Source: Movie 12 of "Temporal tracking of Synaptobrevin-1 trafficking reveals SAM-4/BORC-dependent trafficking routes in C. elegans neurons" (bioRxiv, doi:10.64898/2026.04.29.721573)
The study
The authors hold newly made synaptobrevin-1 (SNB-1, a synaptic vesicle membrane protein) in the endoplasmic reticulum (ER) of C. elegans touch receptor neurons, release it by feeding the worms biotin (the RUSH system), and film where it goes and which other proteins accompany it.

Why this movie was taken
It is part of a comparison of two vesicle-associated RAB proteins, RAB-3 and RAB-27, on SNB-1 vesicles. It shows the major neurite of a PLM neuron in an anaesthetised wild-type L4 larva, 20 min after biotin feeding. Green is SNB-1::SBP::eGFP, the releasable SNB-1; magenta is mCherry::RAB-27. It is a single merged panel. The two colours were imaged one after the other, at 3.2 frames per second, on a spinning-disk microscope; playback is 10 frames per second. Scale bar 5 µm. No clock is printed. The caption does not say which end of the frame is nearer the cell body.

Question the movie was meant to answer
How do SNB-1 and RAB-27 signals behave in the neurite at this time after release, and do they travel together or separately?

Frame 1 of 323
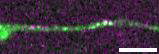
A touch receptor neuron is shipping newly made synaptobrevin out along its major neurite. SNB-1 is a membrane protein made in the ER. Here a hook held it there until biotin freed it, so the tagged SNB-1 can pass through the Golgi and enter transport carriers as a roughly synchronised wave. From other work, such carriers run on neurite microtubules, outward mainly by the kinesin-3 UNC-104/KIF1A and back by dynein. RAB-27 is a small GTPase that attaches to vesicle membranes when GTP-bound, so RAB-27 on a moving SNB-1 carrier would suggest the carrier already has a vesicle-associated RAB identity.

Twenty minutes after biotin feeding, SNB-1 has already entered the neurite, where it forms discrete spots over a fainter continuous signal, perhaps residual ER or unresolved carriers. The SNB-1-rich swelling at one end is probably the edge of the cell body, still holding much of the cargo, though the caption does not confirm this. RAB-27 overlaps SNB-1 in the brightest pair of spots midway along and dominates one spot nearer the swelling; other SNB-1 spots carry little detectable RAB-27. A single frame cannot separate co-transport from chance overlap, and sequential imaging will offset fast carriers between channels.

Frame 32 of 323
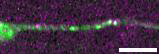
The neuron runs SNB-1 carriers outward along the thin stretch beyond the pair while it holds its largest carriers in place. In the first 1.6 s a compact SNB-1 spot there travels nearly 2 µm away from the swelling at about 1.2 µm/s, and a fainter one follows about 4 s in. Such speeds fit kinesin-3, if the swelling is the cell body, and show that cargo is already moving past the parked sites.

Over the full 10 s, the pair rich in both SNB-1 and RAB-27, the RAB-27-dominated spot and the swelling all shift by a similar 0.6 µm or so in one direction. That shared displacement is the worm or neurite drifting, not motor transport. Because the pair keeps its spacing and both labels throughout, chance overlap of passing carriers is unlikely. Each spot could be one double-positive carrier or a paused cluster of several, perhaps held where microtubules end or motors detach. The SNB-1-rich spot with little RAB-27, between the pair and the swelling, gains roughly 0.3 µm on its neighbours, away from the swelling; this is far slower than the runs, so it may be a short hop or a reshaped cluster.

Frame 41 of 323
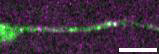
The neuron appears to be sending out a carrier from the swelling while its larger clusters stay parked. Near the end of this roughly 3 s interval, a compact SNB-1 spot emerges just outside the swelling and lies about 0.7 µm further along the neurite some 0.6 s later. At about 1 µm/s, even after allowing for slight drift, it fits the kinesin-3 speeds known elsewhere, though two clear sightings make a short track. If the swelling is the cell body, the move is anterograde. The spot looks pale, but colour blurring makes any small SNB-1 spot look pale here, so RAB-27 on it is not established.

The double-positive pair keeps its place and both labels. The RAB-27-dominated spot creeps a few tenths of a micron away from the swelling. The SNB-1-rich spot between them and the pair elongates and dims, so it may be a loosening cluster of several carriers rather than one large carrier; none is seen leaving it.

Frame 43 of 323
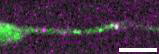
The neuron is being pulled and slightly compressed along its length, which accounts for most of the motion in this roughly 0.6 s. The swelling and the RAB-27-dominated spot advance together by about 0.6 µm, the SNB-1-rich spot midway by about 0.5 µm, and the double-positive pair by only about 0.2 µm. A displacement graded along the neurite suggests a small body movement shortening or tilting this stretch, not motors moving every cluster at once. The earlier creeps of a few tenths of a micron by the parked spots could therefore also be tissue strain.

The compact carrier outside the swelling can no longer be followed securely. An SNB-1 patch closes on the RAB-27-dominated spot at roughly 1.5 µm/s and may be that carrier, but neighbouring SNB-1 patches make the match ambiguous. A smaller RAB-27 spot becomes clearer beside the larger one and keeps nearly constant spacing from it, so it is probably parked too. Both contain little SNB-1, suggesting RAB-27 membranes separate from the new cargo.

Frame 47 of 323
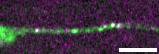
The neuron springs back from its brief compression, and SNB-1 now coincides with the parked RAB-27 spot. Over about 1.2 s the swelling and that spot retreat together by roughly 0.8 µm, the midway SNB-1 cluster by about 0.3 µm, and the double-positive pair hardly at all. This reversal supports elastic body movement rather than motor transport.

The RAB-27 spot is first flanked by SNB-1, then carries both labels in the last two frames, when it is nearly still. A SNB-1 carrier may have stopped at or passed over it, so the earlier suggestion that this RAB-27 membrane is separate from new cargo is now weaker. Sequential imaging of moving tissue could also have split labels that were already together. Its smaller neighbour is no longer distinct; merging, departure and dimming all remain possible.

In the pair, RAB-27 now appears with SNB-1 in both members, which end slightly further apart. A pale spot beside them is seen too briefly to track.

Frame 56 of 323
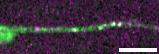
A RAB-27 carrier runs into the midway SNB-1 cluster, while SNB-1 slides off the RAB-27 membrane parked near the swelling. The RAB-27-rich spot starts about 1 µm short of the cluster, on the swelling side, and reaches it in roughly 2 s, at about 0.5 µm/s, while its neighbours barely move. It then stays there, so the midway cluster now carries both labels. It shows no clear SNB-1 on the way, which suggests that RAB-27 membrane can move without the new cargo and meet it at a pause site. The speed is slow for kinesin-3 alone, so brief stalls or a different motor are possible.

The parked RAB-27 membrane keeps its place as its double label gives way to mainly RAB-27. The SNB-1 spot moves off it within about 1 s and pauses roughly 0.7 µm beyond, away from the swelling, where it remains to the end. This favours an SNB-1 carrier passing over a separate RAB-27 membrane rather than lasting fusion.

The double-positive pair keeps its position, spacing and both labels. RAB-27 and SNB-1 therefore remain together at some stationary sites but only briefly coincide at another.

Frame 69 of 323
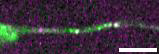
A mostly SNB-1 carrier makes the clearest motor-driven run so far. From beside the parked RAB-27 membrane it travels away from the swelling at about 1.3 µm/s, covering nearly 3 µm in roughly 2.2 s while its neighbours barely move. Steady directed motion at this speed fits UNC-104/KIF1A transport, if the swelling is the cell body. It shows no clear RAB-27, though sequential imaging could hide or misplace a faint label on a moving carrier.

The carrier then slows abruptly about 1 µm short of the midway cluster and creeps on for the remaining 2 s or so, closing part of the gap without merging. It may be stalled by other parked carriers or at a microtubule end. The midway cluster keeps both labels, so the RAB-27 membrane that joined it has stayed.

At the end, the neurite compresses again: the swelling side advances while the double-positive pair shifts back toward it by about 0.4 µm. The pair's nearer member also dims, perhaps by losing material or leaving focus.

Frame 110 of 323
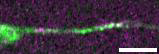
The neuron sends an SNB-1 carrier out of the midway cluster and then separates the cluster's remaining SNB-1 from its RAB-27. About 1.5 s in, an SNB-1 spot leaves the cluster, crosses roughly 2 µm away from the swelling in about 2.2 s, at some 1 µm/s, and joins the cluster before the pair. The tissue is nearly still and the spot shows no clear RAB-27, so this is another kinesin-3-like run of mostly SNB-1 cargo, linking one pause site to the next.

About 7 s in, the brightest midway SNB-1 steps about 0.6 µm outward within roughly a second and stops, while the RAB-27 stays at the old position to the end. RAB-27 membrane has therefore stayed while SNB-1 moved. A short motor-driven hop explains this, but one carrier fading as another brightens ahead could also do so.

The RAB-27 membrane near the swelling stays parked, and the smaller RAB-27 spot briefly reappears, so its earlier disappearance was probably dimming or loss of focus. In the pair, the nearer member regains SNB-1 brightness, consistent with refocusing or new arrivals.

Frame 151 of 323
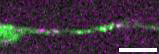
The neuron passes an SNB-1 carrier from the midway cluster to the one just before the double-positive pair. About 3.5 s in, the carrier leaves the cluster, crosses about 2 µm in roughly 2 s at about 1 µm/s, away from the swelling, and joins the next cluster, which brightens and broadens. The midway RAB-27 stays behind and the carrier shows none clearly, so SNB-1 again moves between pause sites ahead of RAB-27. The midway cluster therefore probably holds several carriers.

Near the swelling, an SNB-1 spot creeps outward by about 0.7 µm over some 6 s, meets the parked RAB-27 membrane and overlaps it for roughly 6 s before the two labels part. RAB-27 there does not move, so this looks like a slow SNB-1 visit, probably several short hops.

The pair holds position, but its far member steadily loses SNB-1 through the interval while keeping most of its RAB-27, and its nearer member does not fade with it. Gradual departure of SNB-1 from a retained RAB-27 membrane fits better than defocus of the whole site, though tilt cannot be excluded.

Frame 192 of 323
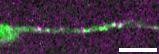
The neuron advances the midway RAB-27 membrane a short way while SNB-1 carriers thread past it. In the last 4 s or so that RAB-27 creeps about 0.6 µm away from the swelling, more than its neighbours shift, and ends at the trailing edge of a compact SNB-1 spot. Creep at about 0.2 µm/s may be a series of short motor-driven hops or RAB-27 membrane being pulled along with SNB-1 carriers.

Between the midway cluster and the one before the pair, SNB-1 spreads into a string through which faint spots step outward. The clearest covers about 1.3 µm in 1.6 s and joins the cluster before the pair, without visible RAB-27. Carriers therefore move from one pause site to the next, rather than only brightening in place. A small double-labelled spot also settles about 3 µm ahead of the parked RAB-27 membrane.

The pair's far member, RAB-27-rich for most of these 13 s, becomes about evenly labelled in the last 2 s or so, so SNB-1 has probably arrived beside it, though its crossing is unseen. The RAB-27 membrane near the swelling stays parked. The pair moves about 0.6 µm outward, then mostly returns: tissue stretch, not transport.

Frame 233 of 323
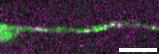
The neuron sends on the SNB-1 that had gathered at the pair's far member and leaves the RAB-27 there. SNB-1 collects on the outer side of that member, shifts by about 5 s to a separate patch roughly 0.8 µm beyond it and waits there. In the last 2–3 s it runs outward by about 3 µm at some 1.4 µm/s, with no clear RAB-27. The far member, whose label balance flickers at first, is RAB-27-rich again once the patch has moved off. SNB-1 thus visits this RAB-27 membrane, pauses beside it and resumes kinesin-3-like travel without it.

The midway cluster behaves differently. Within about 2 s its RAB-27, formerly at the trailing edge, lies on a compact SNB-1 spot about 0.7 µm further along. Both labels stay together there for the rest of the interval, so this is probably shared or tightly apposed membrane. SNB-1 later extends behind it, perhaps as carriers queue.

In the next cluster, the brightest SNB-1 shifts about 1 µm toward the swelling over roughly 4 s, while the pair slips back only 0.2 µm. Dynein-driven return is possible, but so is redistribution among unresolved carriers.

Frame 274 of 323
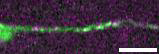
An SNB-1 carrier makes the longest run of the movie so far. From just outside the swelling it passes the parked RAB-27 membrane without stopping and enters the midway cluster, covering over 6 µm in about 5 s at 1.3 µm/s. It shows no clear RAB-27. A second SNB-1 carrier follows about 4 s later and covers over 2 µm before it is lost at the SNB-1 spot just beyond that membrane. Export from the swelling, probably the cell body, is therefore continuing.

The midway cluster itself moves both ways. At first SNB-1 from the next cluster drops back about 1.5 µm into it at about 1.2 µm/s, as dynein could do. The cluster then retreats toward the swelling by nearly 1 µm more than the tissue does over some 7 s, carrying both labels, although RAB-27 becomes faint late on. Once the long-run carrier arrives, the cluster advances about 1 µm in 3 s. A double-labelled spot then appears at the near edge of the next cluster as a pale patch between the two disappears, perhaps a short shared hop. Moving together in both directions suggests that the two proteins share, or are tethered on, some membrane.

The pair slips back 0.4 µm in one step, which is tissue movement. Its nearer member stays SNB-1-rich and its far member RAB-27-rich. The RAB-27 membrane near the swelling stays put while its label dims at the end.

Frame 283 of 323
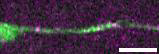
The neuron keeps RAB-27 membrane at its two main pause sites while SNB-1 shuffles around them. Near the swelling, the parked RAB-27 membrane ends compact and bright, so its recent dimming was probably focus or flicker, not loss of RAB-27. The pair's far member becomes more RAB-27-rich from about 2 s without moving, whereas the nearer member stays SNB-1-rich, supporting two unlike membranes or carrier groups side by side.

The midway cluster holds its place, while the SNB-1 ahead of it breaks into separate patches and rejoins within a second, fitting unresolved carriers jostling rather than a directed run. A small double-labelled spot between the swelling and that cluster stays still for about 2 s, then fades; departure and defocus both remain possible. Late on, the swelling and nearby RAB-27 membrane advance 0.3–0.4 µm while the pair barely moves: tissue compression again, not transport.

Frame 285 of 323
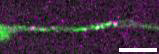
The neuron recoils from its recent compression, and most of the movement in this roughly 0.6 s is tissue strain rather than cargo transport. The swelling retreats by about 1 µm, the nearby parked RAB-27 membrane and the SNB-1 patch just beyond it by about 0.6–0.7 µm, while the far member of the paired site barely shifts. This graded displacement fits stretch of a neurite anchored better near the pair.

RAB-27 stays at both main pause sites through the stretch, suggesting that the membranes carrying it are held to the neurite's structure and move with it. A pale, double-labelled spot ahead of the parked RAB-27 membrane also keeps a spacing of about 2.6 µm from it. If this is the small spot that faded earlier, defocus is more likely than departure.

The SNB-1 between the midway cluster and the pair splits into two stretches. The pull may have separated neighbouring carriers, but unresolved shuffling could do the same. No clear motor-driven run is visible.

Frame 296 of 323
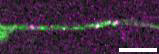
The neuron moves a carrier bearing both RAB-27 and SNB-1 from the midway cluster to the one before the pair. The double-labelled spot at the front of the midway cluster sits still for about 1.6 s, then advances about 1.5 µm outward in the next 1.6 s or so, with both labels in the same place at each step where it can be seen. The parked RAB-27 membrane near the swelling and the pair's far member each move by little more than 0.1 µm, so tissue strain does not explain this. At about 0.9 µm/s it fits kinesin-3 and is the best evidence so far for RAB-27 moving with SNB-1.

A weaker double-labelled spot already lay at the landing site, so the last step, where the two merge, is not resolved. However, both labels fall at the site left behind and brighten at the site reached, as expected if the carrier has joined resident membrane rather than merely flickered there. The rest of the midway SNB-1 thins into a fainter string.

The far member, RAB-27-rich at first, gains SNB-1 in the last 0.6 s or so, resembling its earlier brief visits. A compact spot behind the midway cluster is seen only once, so its origin is unknown.

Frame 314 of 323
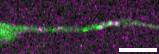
The neuron keeps RAB-27 at its established pause sites while another body movement compresses the neurite. For about 4.7 s the swelling, the nearby RAB-27 membrane and the paired site move little. Then, within about 0.9 s, the swelling and that membrane advance by roughly 1 µm, while the pair slips back about 0.2 µm: strain, not motor transport.

The compact spot in the cluster before the pair keeps both labels near its site throughout, so the double-labelled carrier that arrived there has parked, probably alongside resident RAB-27 membrane. A pale spot again lies about 2.6 µm ahead of the RAB-27 membrane near the swelling and shifts with it, as before, so it too is probably a parked carrier.

Before the compression, midway SNB-1 creeps about 0.6 µm outward over 2.8 s, more than its neighbours; short hops or carrier turnover could explain this. Its later brightening may partly reflect crowding or refocusing. Faint SNB-1 appears intermittently just beyond the pair, but no onward run is resolved.

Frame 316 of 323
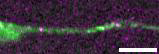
The neuron is still being compressed from the swelling side, and its main cargo sites are mostly carried along with the tissue. Over about 0.6 s the swelling advances by roughly 0.7 µm, the midway SNB-1 cluster by about 0.5 µm and the pair's far member by only about 0.1 µm. The parked RAB-27 membrane breaks this gradient, moving about 0.3 µm and then slipping partly back, so local bending, or some slow movement of the midway cargo, may add to the strain.

That RAB-27 membrane is flanked by SNB-1 at first, then carries both labels once it slows. Sequential imaging of moving tissue can split labels in this way, so a new arrival need not be involved. The far member likewise turns RAB-27-rich and then more evenly labelled, within its usual flicker. Midway SNB-1 and the pair's nearer member dim in the last frame, and RAB-27 at the leading edge of the cluster before the pair becomes hard to see; tilt out of focus could explain all three. No motor-driven run is resolved.

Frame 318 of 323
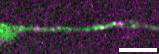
The neuron springs back from the compression, and its parked membranes separate with the stretching tissue. Over about 0.6 s the swelling, the nearby RAB-27 membrane and the pale spot just under 3 µm ahead of it all retreat by roughly 0.5–0.6 µm. The midway cluster and the one before the pair shift by little more than 0.1 µm, while the paired site moves about 0.3 µm the other way. Opposite displacements around a nearly still middle fit elastic re-extension better than motor transport.

RAB-27 reappears with SNB-1 at the leading edge of the cluster before the pair, and the pair's nearer member brightens. Their recent dimming was therefore probably defocus rather than loss of cargo. The far member pales, then turns strongly RAB-27-rich, whereas the RAB-27 membrane near the swelling goes from RAB-27-rich to dim and more evenly labelled. Such rapid swings in moving tissue fall within the flicker expected from sequential imaging, so they do not establish SNB-1 exchange. No motor-driven run is resolved.

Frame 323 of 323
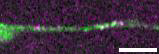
The neuron ends the movie with its RAB-27 membranes still parked and SNB-1 concentrated mainly around them. Over these 1.6 s the recoil has finished: the RAB-27 membrane near the swelling, the pale spot about 2.8 µm ahead of it and the paired site each move by about 0.1 µm or less. In this still tissue that RAB-27 membrane regains a bright, RAB-27-rich signal, so its dimming during the recoil was probably motion or defocus. The pair's far member also keeps RAB-27 while its nearer neighbour stays SNB-1-rich, with only flickers of RAB-27. A compact SNB-1 spot just beyond the pair becomes diffuse; dispersal, departure and defocus all fit.

Across the movie, the clear long runs carried SNB-1 without detectable RAB-27, between stationary sites where RAB-27 stayed. RAB-27 was not fixed everywhere, however: the midway RAB-27 membrane shifted with SNB-1 in both directions and made a short outward move with it. This favours largely parked RAB-27 membranes with more mobile SNB-1 carriers around them and occasional short-range travel together.

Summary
The PLM neuron exports SNB-1 released from the ER in motor-driven carriers that run outward between recurring pause sites. The SNB-1-rich swelling, probably the cell body edge, stays loaded over about 100 s. At least six SNB-1 runs are clear, at 1–1.4 µm/s away from the swelling: beyond the pair at 0–2 and 70–73 s, from beside the parked RAB-27 membrane at 17–19 s, between the midway cluster and the next at 23–25 and 37–40 s, and from the swelling to the midway cluster, over 6 µm, at 74–80 s. These fit UNC-104/KIF1A, which carries synaptic vesicle proteins in these neurons (PMC11081264), but the motor was not imaged.

RAB-27 membrane near the swelling stays parked throughout, apart from tissue movement, while SNB-1 repeatedly reaches, overlaps or passes it. The midway RAB-27 is mobile: a RAB-27-rich spot joins that cluster at 14–16 s, and the membrane later shifts outward, back and outward again over a few microns, mostly with SNB-1. In the distal pair the far member loses much of its SNB-1 between about 30 and 45 s and becomes RAB-27-rich; the nearer member stays SNB-1-rich. Several body movements (about 13–15, 88–89 and 97–99 s) compress and stretch the neurite, accounting for many shared shifts.

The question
They do both, at different ranges. SNB-1 and RAB-27 share stationary sites: the distal pair early (frames 1–56), the midway cluster from about frame 53, and the cluster before the pair late (frames 296–314). Long, fast travel was mostly SNB-1 alone: no clear run carried RAB-27 above what colour blur gives a small SNB-1 spot (frames 56–63, 74–81, 121–127, 226–234 and 239–255). Joint travel was short: both labels shifted together in the midway cluster (frames 233–267, with RAB-27 faint around the turn) and moved about 1.5 µm outward in one step (frames 290–296), leaving the old site and brightening the new one. RAB-27 also moved without clear SNB-1 (frames 45–53), and SNB-1 left RAB-27 behind (frames 90–110 and 209–234). Sequential imaging and weak RAB-27 signal could hide a faint label on fast carriers, and one neuron cannot give a frequency. From other work, only a subset of SNB-1 carriers leaving the cell body carry RAB-3 (PMC11081264), so mixed carriers would not be surprising.

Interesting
1. SNB-1 carriers reach parked RAB-27 membranes, pause or pass, and move on. At the far member, gathered SNB-1 shifts off and then runs outward at about 1.4 µm/s, leaving RAB-27 in place (frames 192–234). The parked RAB-27 may be older vesicle clusters or dense-core vesicles, which RAB-27 helps tether elsewhere (PMC8612575). The sequence is fairly sure; the identity is a guess. Simultaneous two-colour imaging with a dense-core marker such as IDA-1, plus photobleaching, would test this.

2. The far member loses SNB-1 gradually while keeping most of its RAB-27, and its neighbour does not fade. SNB-1 carriers probably leave a retained RAB-27 membrane; local tilt is less likely but not excluded. Confidence is moderate. Bleaching the site and watching each label refill would compare their turnover, and loss of the activator AEX-3, shared with RAB-3 (PMC8612575), could show whether RAB-27 needs GTP loading to stay.

3. The midway cluster, carrying both labels, moves back toward the swelling and then outward again, starting outward after a fast SNB-1 carrier joins it. Opposing dynein and kinesin-3 on one cluster would fit, and the arriving carrier may have brought active motors, but one coincidence is weak evidence. Pausing at recurring sites fits microtubule ends, where synaptic vesicle precursors stall in other C. elegans neurons (PMC7873188). Labelling microtubule ends and motors would help.

